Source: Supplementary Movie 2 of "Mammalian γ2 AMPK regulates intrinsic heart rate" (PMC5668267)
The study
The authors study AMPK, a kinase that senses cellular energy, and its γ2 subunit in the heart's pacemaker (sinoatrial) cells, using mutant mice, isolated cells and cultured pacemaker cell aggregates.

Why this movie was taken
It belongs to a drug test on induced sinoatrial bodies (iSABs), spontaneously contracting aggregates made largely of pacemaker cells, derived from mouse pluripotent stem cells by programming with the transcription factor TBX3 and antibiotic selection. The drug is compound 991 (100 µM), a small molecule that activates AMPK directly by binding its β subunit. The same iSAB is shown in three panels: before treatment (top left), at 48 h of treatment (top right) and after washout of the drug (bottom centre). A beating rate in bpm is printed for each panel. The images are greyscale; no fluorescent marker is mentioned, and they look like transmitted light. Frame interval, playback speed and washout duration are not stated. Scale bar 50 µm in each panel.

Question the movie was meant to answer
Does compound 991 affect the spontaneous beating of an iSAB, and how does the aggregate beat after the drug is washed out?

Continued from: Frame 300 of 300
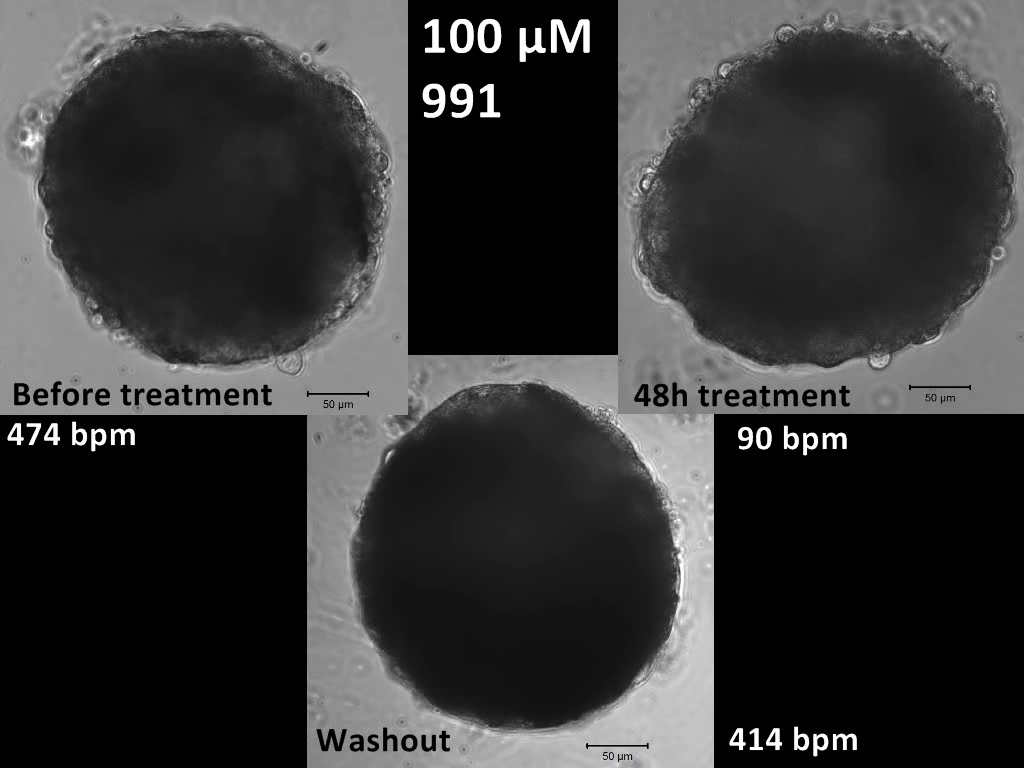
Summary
An iSAB makes its own rhythm. Its sinoatrial-like cells drift to threshold through funny current and calcium-driven sodium-calcium exchange, fire, shorten shallowly and relax, and gap junctions probably keep them together. AMPK normally reads energy supply; 991 activates it directly.

All three aggregates beat visibly. Before treatment (printed 474 bpm), the rim cycles about every 3.65 frames from beginning to end, with little pause. At 48 h of 991 (90 bpm) it gives 16 discrete twitches, about 19 frames apart and very regular, with a motionless rim between them. After washout (414 bpm) it cycles about every 4.2 frames. Much of the rim moves by about 0.7 µm before treatment, 1.1 µm under 991 and 0.3 µm after washout, shearing rather than shrinking evenly. The frame interval is unstated, and every third frame repeats the image before it, but all three printed rates imply the same playback of about 28 to 29 frames per second. Each aggregate returns to its resting form, without lasting shortening or visible disintegration.

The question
The movie answers this clearly for one aggregate. Rim movement alone puts the treated rate at about 19% of the starting rate and the washout rate at about 87%, matching the printed values (81% slowing, 87% recovery). The pacemaker is suppressed, not destroyed, and contraction under 991 is no shallower. The fast beats are covered by only two or three distinct images each, so their absolute rate leans on the labels. Without a vehicle control, this movie cannot establish that AMPK causes the slowing. The companion movie helps: 0.5 mM AICAR, which activates AMPK through the nucleotide site of its γ subunit instead (PMC12880560), also slows an iSAB, from a printed 348 to 126 bpm, and the rhythm returns after washout (498 bpm). Rim movement there gives matching ratios. Two drugs with different binding sites make a shared AMPK effect more likely than an off-target action of 991, though AICAR has off-target effects too.

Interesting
First, 991 lengthens the pause much more than the twitch. At the printed rates, movement lasts roughly 90 ms before treatment and 150 ms under 991, while the still interval grows from a few tens of milliseconds to about half a second. I am confident of the pause, less of its cause: fewer HCN4 channels at the membrane is plausible, since AICAR lowers funny current in mouse sinoatrial cells (PMC12880560), but weaker calcium cycling or a fixed-ratio block of a faster clock could also do it. Voltage and calcium imaging with faster recording would separate them.

Second, the washout rim moves less than half as far as the untreated rim although its rate is nearly restored. Incomplete recovery of contraction is possible, but so are orientation or focus. The treated aggregate is also slightly broader, about 284 µm against 274 µm before and 273 µm after washout, which could be altered cell volume or just a turned, uneven ball. Confidence is low for both. Volumetric imaging of replicate vehicle-treated and drug-treated aggregates would decide.

Third, recovery was 87% after 991 but about 143% after AICAR in the companion movie. The baseline rate of an iSAB may therefore drift over days, so the missing 13% need not mean residual drug. Long recordings of untreated aggregates would show how large that drift is.

